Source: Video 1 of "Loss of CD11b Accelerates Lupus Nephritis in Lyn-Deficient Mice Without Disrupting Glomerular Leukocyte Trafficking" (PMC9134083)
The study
Lyn-/- mice develop a spontaneous lupus-like disease with glomerulonephritis. The authors crossed them with mice lacking the leukocyte integrin CD11b (Itgam-/-) and compared immune cells, kidney disease and leukocyte trafficking.

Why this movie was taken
To watch neutrophils in the glomerular vessels of live, anaesthetised 24-week-old mice by intravital multiphoton microscopy of the exteriorised left kidney. Three labelled panels, left to right: C57BL/6 (control), Lyn-/-, Lyn-/-Itgam-/-. Red: anti-CD31, labelling the glomerular microvasculature and used to locate glomeruli. Green: anti-Ly6G, labelling neutrophils. The paper does not explain the broad green/yellow signal around the glomeruli. Monocytes (anti-Ly6C, blue-emitting dye) were also labelled in these experiments but belong to Video 2. Recordings were z-stacks about 100 µm deep, every 30 s for 30 min; whether each clip shows the full recording is unsure. Each panel has a scale bar, apparently 20 µm where legible.

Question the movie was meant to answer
How do neutrophils behave in the glomerular vessels of each genotype, in number adhering and time retained?

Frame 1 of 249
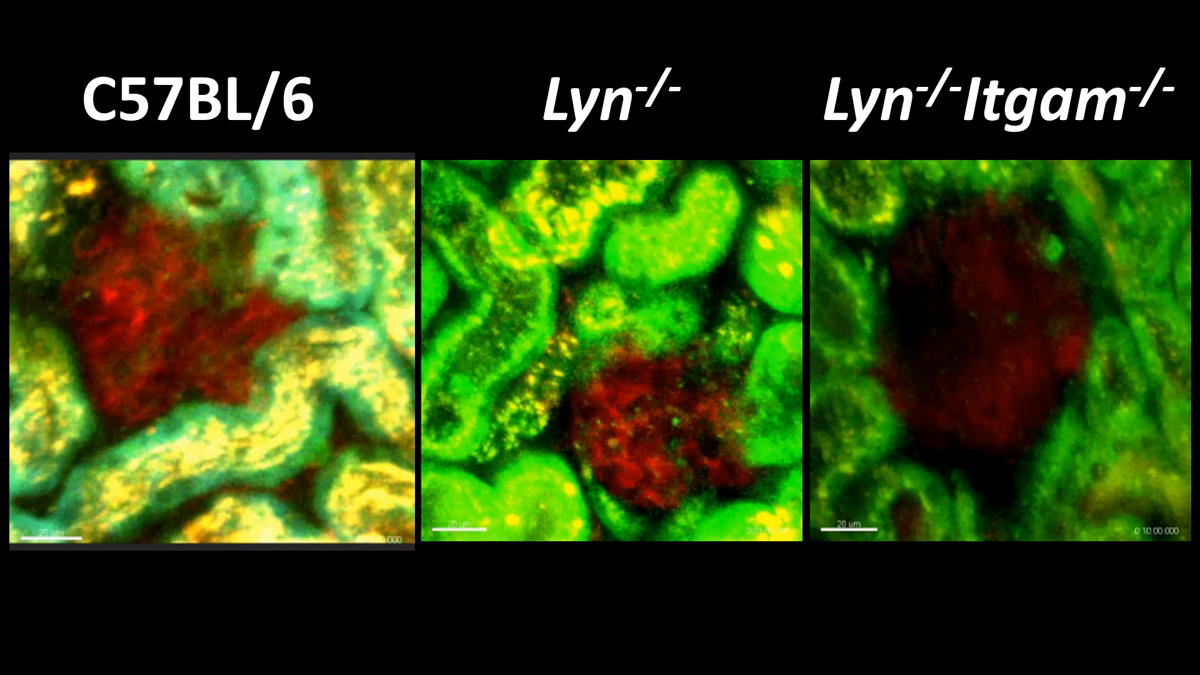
Each panel centres on a glomerulus, a knot of capillaries that filters plasma under pressure, outlined by endothelial CD31 and packed among cortical tubules. The broad tubular signal, with bright granules inside the epithelium, is probably autofluorescence from metabolic cofactors and lysosomes, so it should not be read as Ly6G.

Other intravital work shows that neutrophils normally enter glomerular capillaries, pause or crawl for minutes, and leave. Longer stays give them time to respond to deposited immune complexes and release oxidants and proteases against the filter. Lyn normally restrains B-cell and myeloid signalling, and its loss leads to autoantibodies and glomerulonephritis. CD11b pairs with CD18 to form Mac-1, which binds endothelial ICAM-1 and complement fragment iC3b. The triple comparison therefore asks whether Mac-1 changes how many neutrophils adhere in the diseased tuft, and for how long.

At the start, the control tuft holds no distinct Ly6G-positive cell. The Lyn-/- tuft contains several small bright bodies among its capillary loops, probably neutrophils, though some may be autofluorescent granules. The Lyn-/-Itgam-/- tuft has one compact, neutrophil-sized body near its margin and a few faint specks. A single frame cannot separate adherent cells from passing ones.

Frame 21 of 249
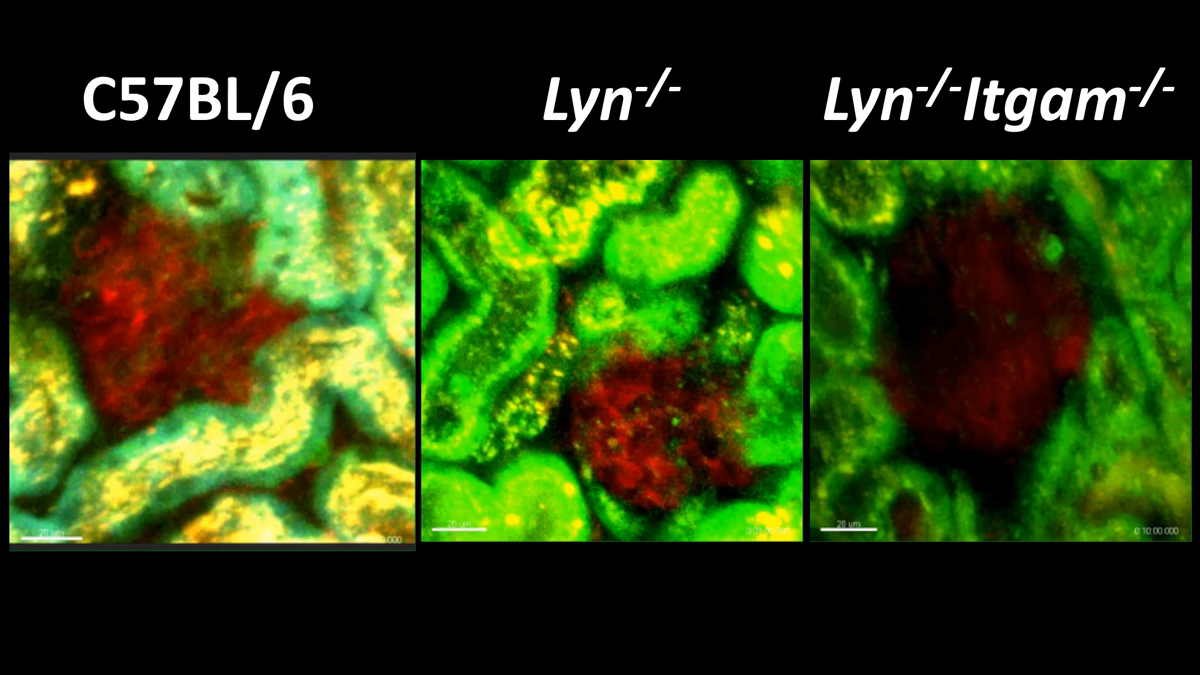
No neutrophil visibly arrives, leaves or crawls in any of the three tufts. The control capillaries still hold no distinct Ly6G-positive cell, the small bright bodies in the Lyn-/- tuft keep their places among the loops, and the compact body near the Lyn-/-Itgam-/- margin keeps its shape and position.

This stillness should not yet be read as firm adhesion. The clock in the Lyn-/-Itgam-/- panel, the most legible one, reads 10:00 in both frames, so the clip is probably holding one recorded time point across many video frames. With little or no biological time elapsed, an arrested neutrophil, a slowly crawling one and a fixed autofluorescent granule would all look alike. The differences between tufts therefore remain a snapshot of where candidate cells sit, and say nothing so far about how long Mac-1 or other adhesion molecules retain them.

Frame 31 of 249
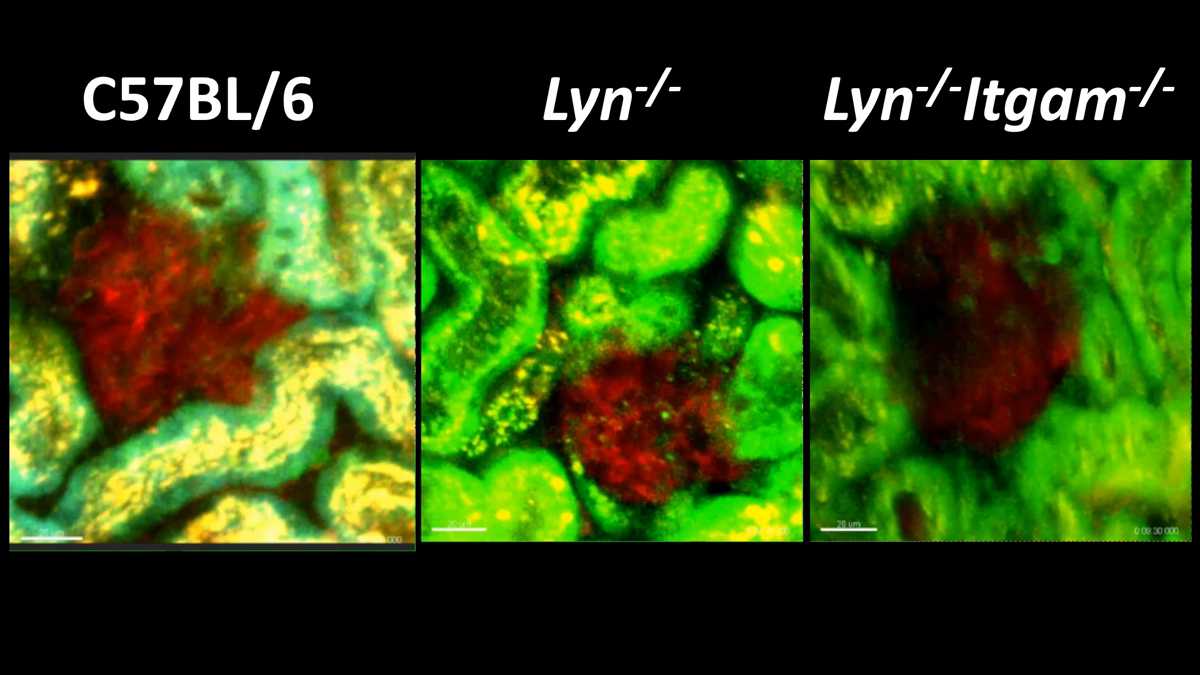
The neutrophil candidates in both mutant tufts stay with their capillaries across what is now a real step in the recording, so they are probably held rather than carried through by flow, which would clear a free cell from a tuft within seconds. In the Lyn-/- glomerulus, the brightest small body shifts only with the surrounding loops, though a fixed autofluorescent granule would do the same.

In the Lyn-/-Itgam-/- tuft, the compact marginal body dims and blurs but remains near its site. Tubules and capillaries change outline together there, so the kidney probably moved through the imaging plane, and the dimming is not evidence of detachment. If this is a neutrophil, another adhesion molecule such as LFA-1 could hold it without CD11b. The control tuft still shows no distinct neutrophil.

The double-mutant clock now reads 9:30 after 10:00, so the recording may be reversed or restarted here; persistence can be judged, but not order or direction.

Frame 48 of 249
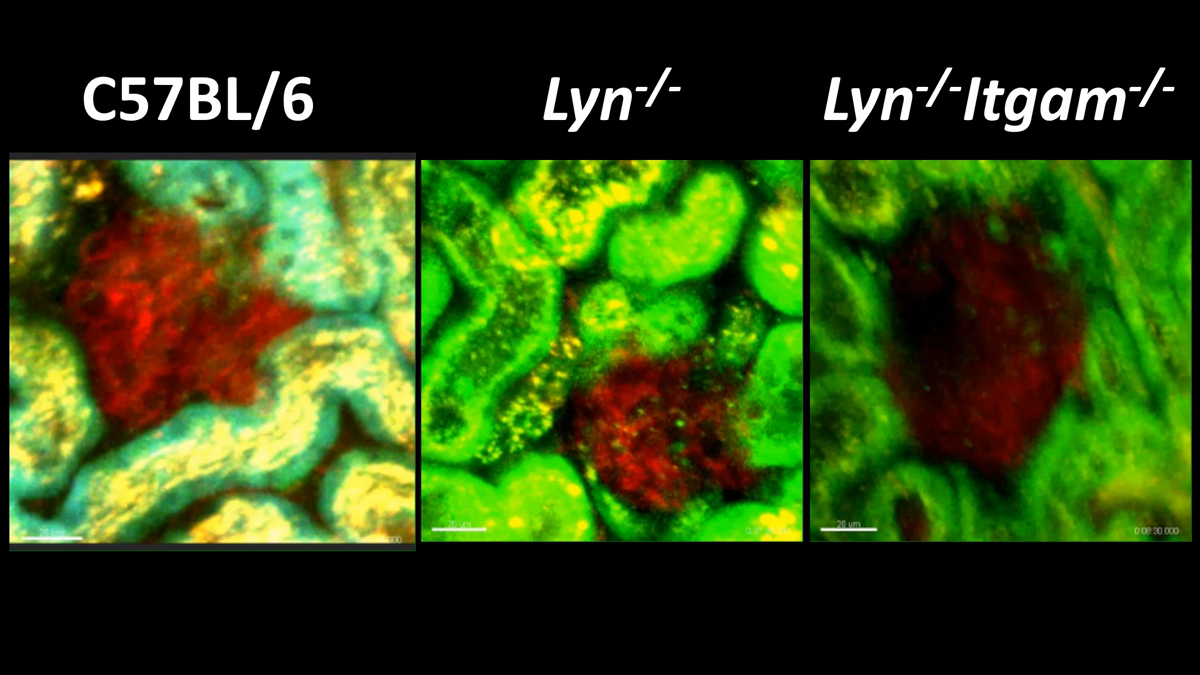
The bright bodies in the Lyn-/- tuft stay held among its capillary loops at each further recorded time point. The brightest one moves only as far as the neighbouring tubules do, so it neither crawls nor detaches. It is only a few micrometres wide against the 20 µm bar, small for a whole neutrophil, so it could be an optical slice of an arrested cell or an autofluorescent granule. This panel's faint clock appears to begin 0:01 both here and in the opening image, although several different time points lie between them, so its images may not play in recorded order and no duration can be given.

In the Lyn-/-Itgam-/- tuft, the compact marginal body becomes distinct again, then fades as the surrounding tissue shifts. Its return supports the earlier reading that dimming reflected kidney motion, not detachment. If it is a neutrophil, it stays attached without Mac-1, possibly through LFA-1. The control tuft still retains no distinct neutrophil.

The double-mutant clock appears to keep falling in 30-second steps, so this stretch probably plays backwards. Persistence is unaffected, but an apparent arrival would really be a departure.

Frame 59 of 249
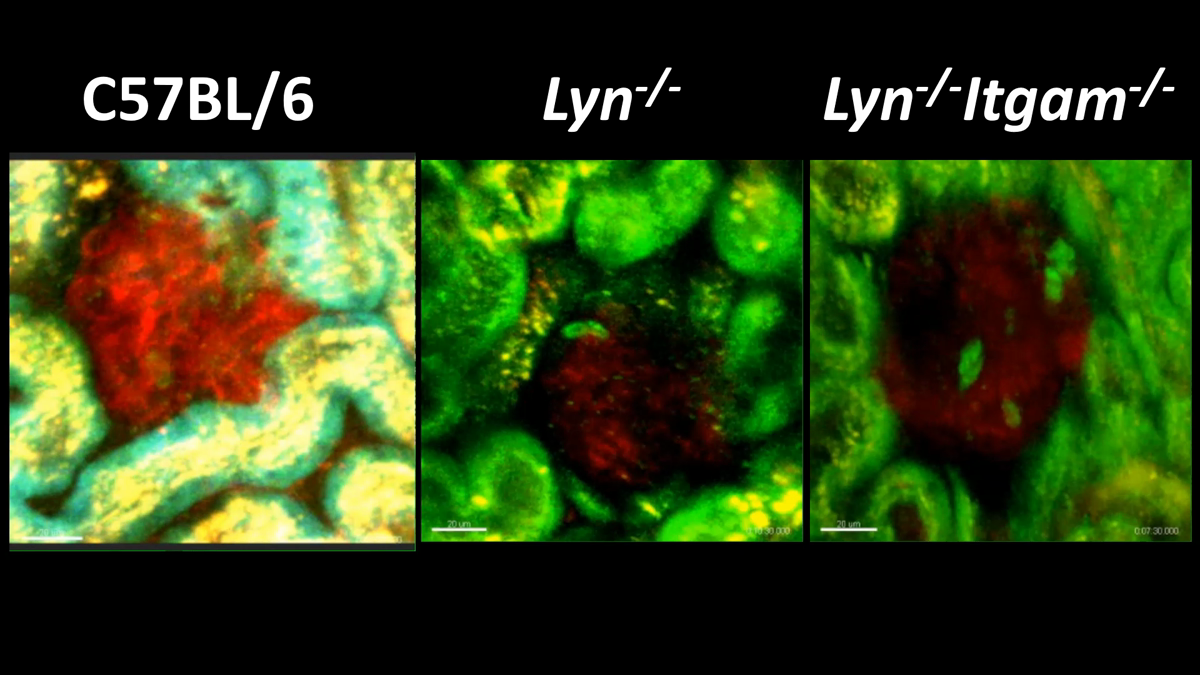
Whole neutrophil-sized cells now appear in both diseased tufts, so neutrophils probably occupy these glomerular capillaries with or without Mac-1. In Lyn-/-, an irregular Ly6G-positive cell at the tuft edge is followed by a crescent about 16 µm long and 5 µm wide, displaced further than the surrounding tissue. A cell crawling along a curved capillary would look like this. However, the clock here now reads 10:30, after readings that began 0:01 a few steps ago, so this panel plays its time points out of order. What looks like arrival or loss between its successive images cannot be read as such, and neither can the disappearance of the small inner bodies.

In Lyn-/-Itgam-/-, several rounded cells cluster at the margin and a spindle-shaped one about 18 µm long lies inside the tuft, its shape suggesting confinement in a narrow capillary. It is present at 7:30 but not at 8:00, although the marginal cells and tuft outline are almost the same in both. With the clock running backwards, the spindle cell is therefore probably leaving between 7:30 and 8:00. The marginal cells stay near their site.

In the control tuft, a dim oval body about 7 by 11 µm becomes visible among the lower loops and keeps its place at the next time point. It could be a neutrophil partly out of focus, but is too faint to be sure.

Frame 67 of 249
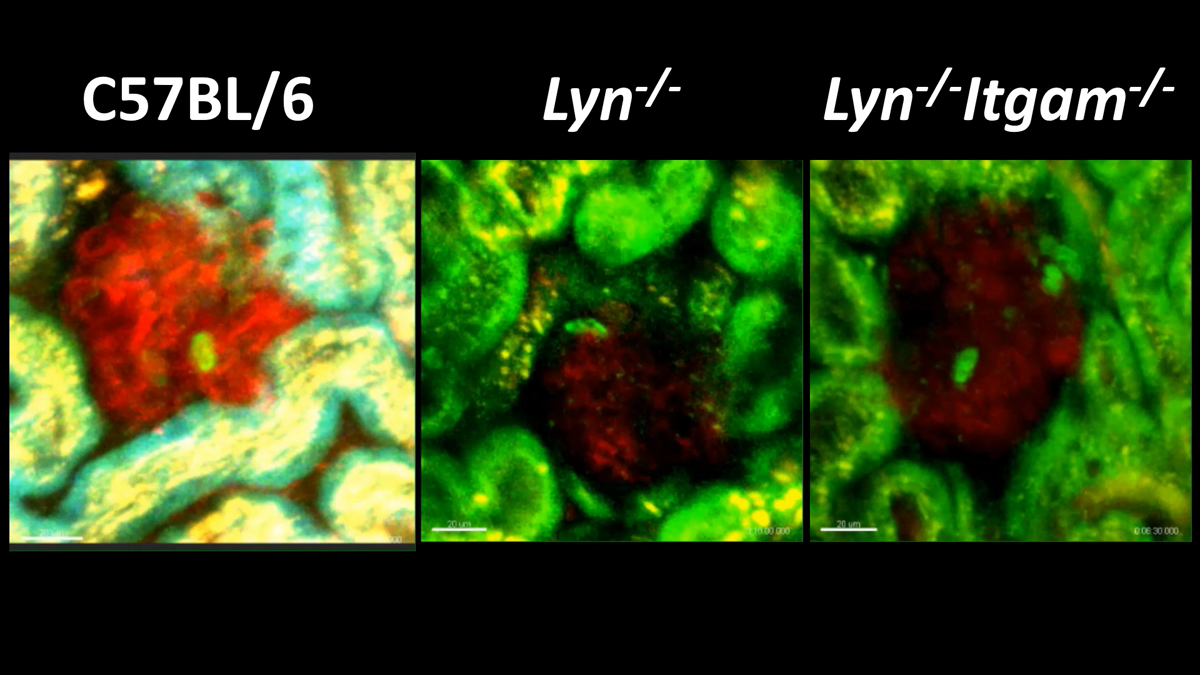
A neutrophil now occupies a control glomerular capillary, so healthy tufts also host these cells, as other intravital work reports (PMC10909409). The elongated cell, roughly 7.5 by 14 µm, appears between recorded time points and then holds its place. The neighbouring tubules barely move, which favours real traffic over a large focal shift. The CD31 and tubular signals here brighten steadily as the clip plays, as CD31 does in the double mutant while its clock falls, so this panel probably plays backwards too and the event is more likely a departure. The dim oval body beside it keeps its place as well, so two cells may share this tuft.

In Lyn-/-, the crescent cell seems to vanish and return, but the image without it is a much brighter one, probably from far earlier in the recording. The two images that show it are stamped 10:30 and 10:00, next to each other in real time. The cell lies at the same place on the tuft edge in both, within about a micrometre of tissue position, so it is held there for at least 30 seconds.

In Lyn-/-Itgam-/-, the spindle cell stays through clock readings of 7:30, 7:00 and 6:30, becoming shorter and more oval, so without CD11b it is held for at least a minute, by other adhesion molecules or a tight capillary fit. A fainter body lower in the tuft, distinct only at 7:30, may be a brief visitor or out of focus. Marginal cells remain.

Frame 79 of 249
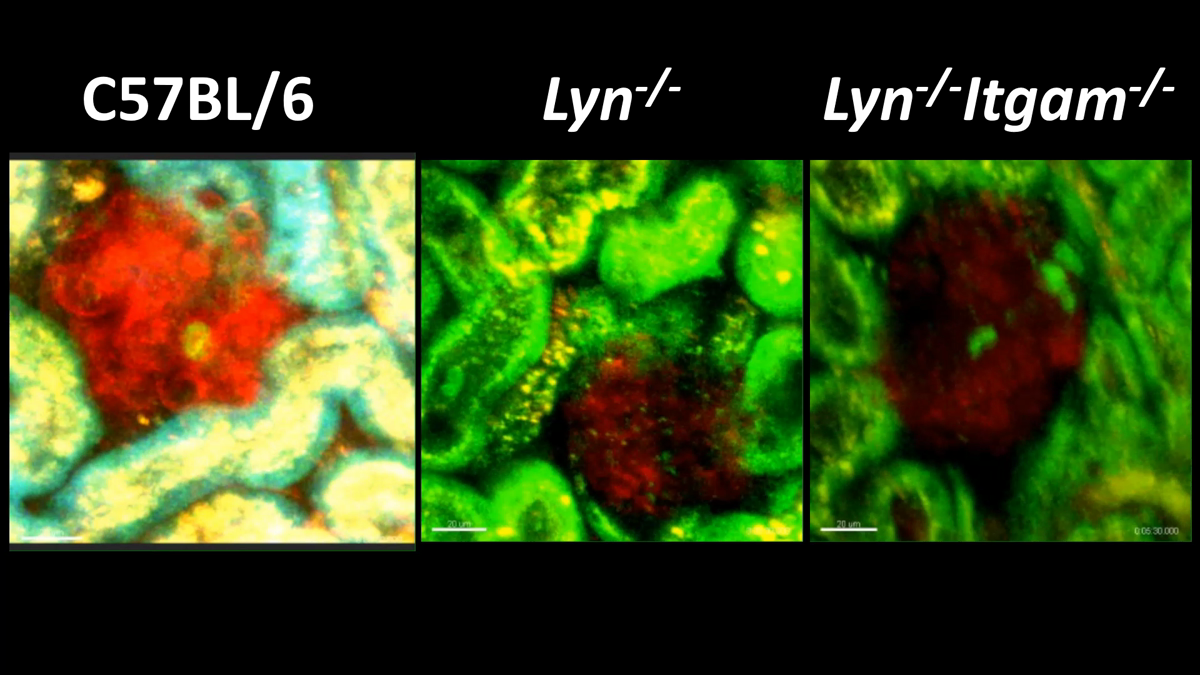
Neutrophils in the Lyn-/-Itgam-/- tuft now look mobile as well as retained. The central cell becomes smaller and two-lobed about 10 µm away in one recorded step, then pauses at the next, while the tuft margin barely moves. This fits crawling or squeezing along a capillary with pauses, without CD11b. In other work no single adhesion molecule tested abolished the neutrophil retention seen in uninflamed glomeruli (PMC10909409), so LFA-1 is only one candidate. A second cell or a different optical slice remains possible. The clock keeps falling, so the true direction is probably the opposite. Marginal cells merge and separate, probably focus rather than detachment.

In Lyn-/-, an oblique rod with one rounded end lies farther along the tuft edge than the crescent, by about 12 µm after allowing for tissue movement. It could be the same cell crawling along an edge capillary. Its image is only slightly brighter than those with the crescent, so it probably comes from shortly before them. The next image, without the rod, is brighter still and probably earlier again, so it does not show departure.

The control neutrophil stays in its capillary region across further recorded steps, moving with the loops. Its rounder, dimmer outline and the loss of the faint body beside it come with a change of plane, so healthy tufts also retain neutrophils for a minute or more.

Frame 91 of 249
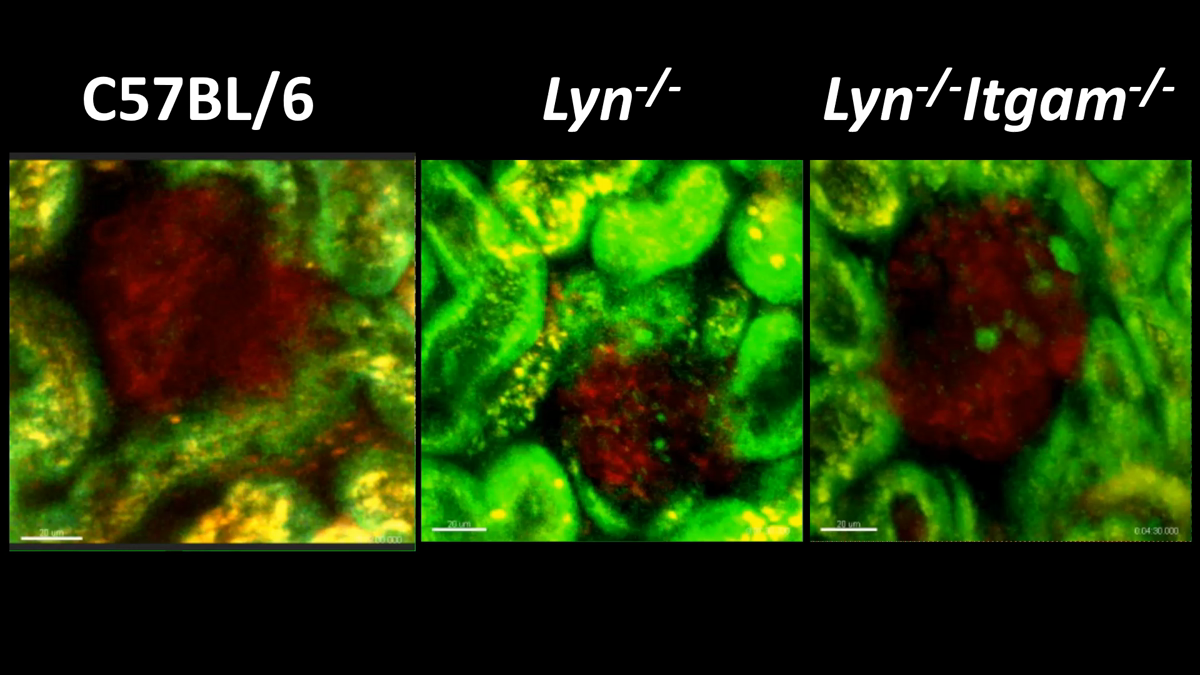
The central neutrophil in the Lyn-/-Itgam-/- tuft now looks arrested: it changes from two-lobed to compact and round while holding its place through clock readings of about 5:30, 5:00 and 4:30, drifting only 1 to 2 µm. After the earlier shift this fits a move-and-pause pattern, held without CD11b by another adhesion molecule or a tight capillary fit. The marginal group goes from two distinct cells to one, then a fainter body shows beside it. The tuft outline barely moves, so cells may be exchanging there, though focus could explain it; with the clock still falling, an apparent loss would be a real arrival.

In Lyn-/-, a body at the tuft's lower edge signals in both channels, as the granules of nearby tubules do, so it is more likely autofluorescent than a neutrophil. It is missing from the next image, but this panel's time points are out of order and the plane differs, so nothing can be said about departure.

The control neutrophil stays in its capillary through another recorded step, making five time points, or at least two minutes. The panel then drops abruptly to its dimmest image after brightening all along. If it plays backwards, this is the recording starting again from its late end, and the cell was already lodged at the first time point. Its appearance earlier in the clip would then be its departure after about two minutes of view.

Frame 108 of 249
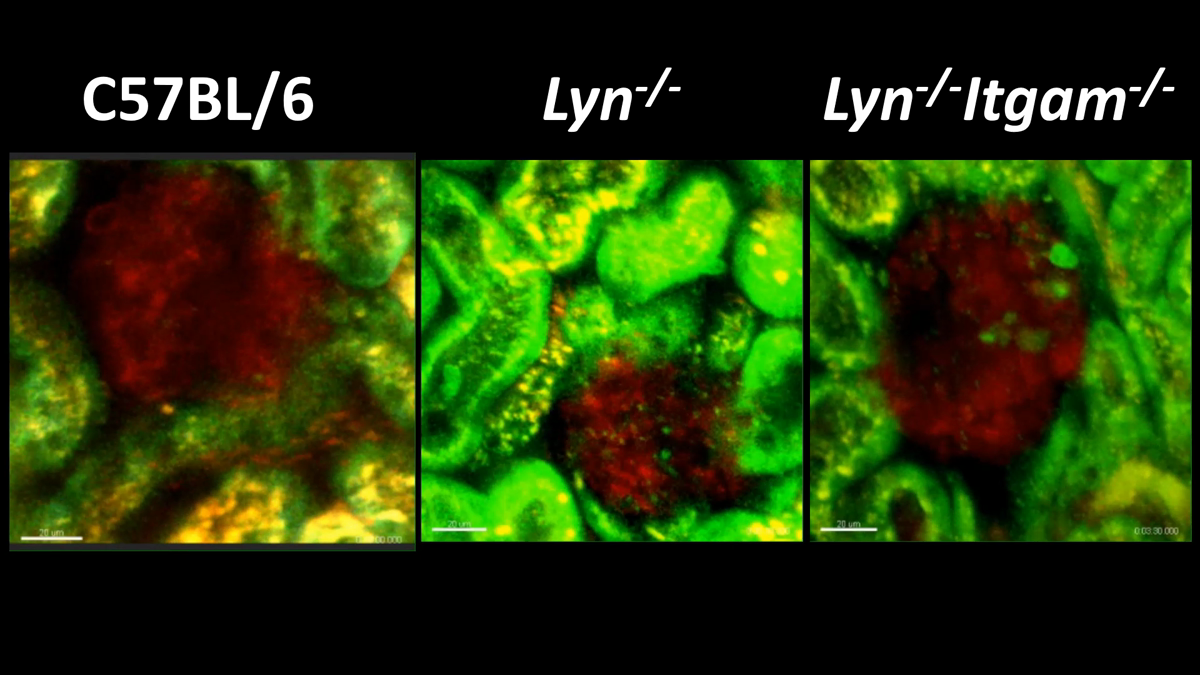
Neutrophil contact with the control tuft now looks brief. A dim, cell-sized body about 9 by 7 µm sits among its capillary loops at one recorded time point only. It is absent 30 seconds before and after, and on one side the plane is almost identical, so a short pause before flow carried the cell on is likelier than focus loss. That is shorter than the average of about 3.5 minutes reported for adherent neutrophils in healthy glomeruli (PMC10909409).

In Lyn-/-Itgam-/-, neutrophils persist as the clock falls from 4:30 through 4:00 to 3:30. The compact central cell becomes several small lobes, with a paler body roughly 15 µm away. A neutrophil deforming in narrow capillaries beside a second cell would explain this, as would a different slice. Two distinct cells now sit at the margin, so adhesion or trapping continues without CD11b.

In Lyn-/-, small bodies lie at nearly the same sites among the loops in several images taken from an unordered sequence, so they were probably fixed for longer than a few steps. Unlike the tubular granules, they signal mainly in the Ly6G channel, which makes my autofluorescence reading less secure; they may be slices of arrested neutrophils.

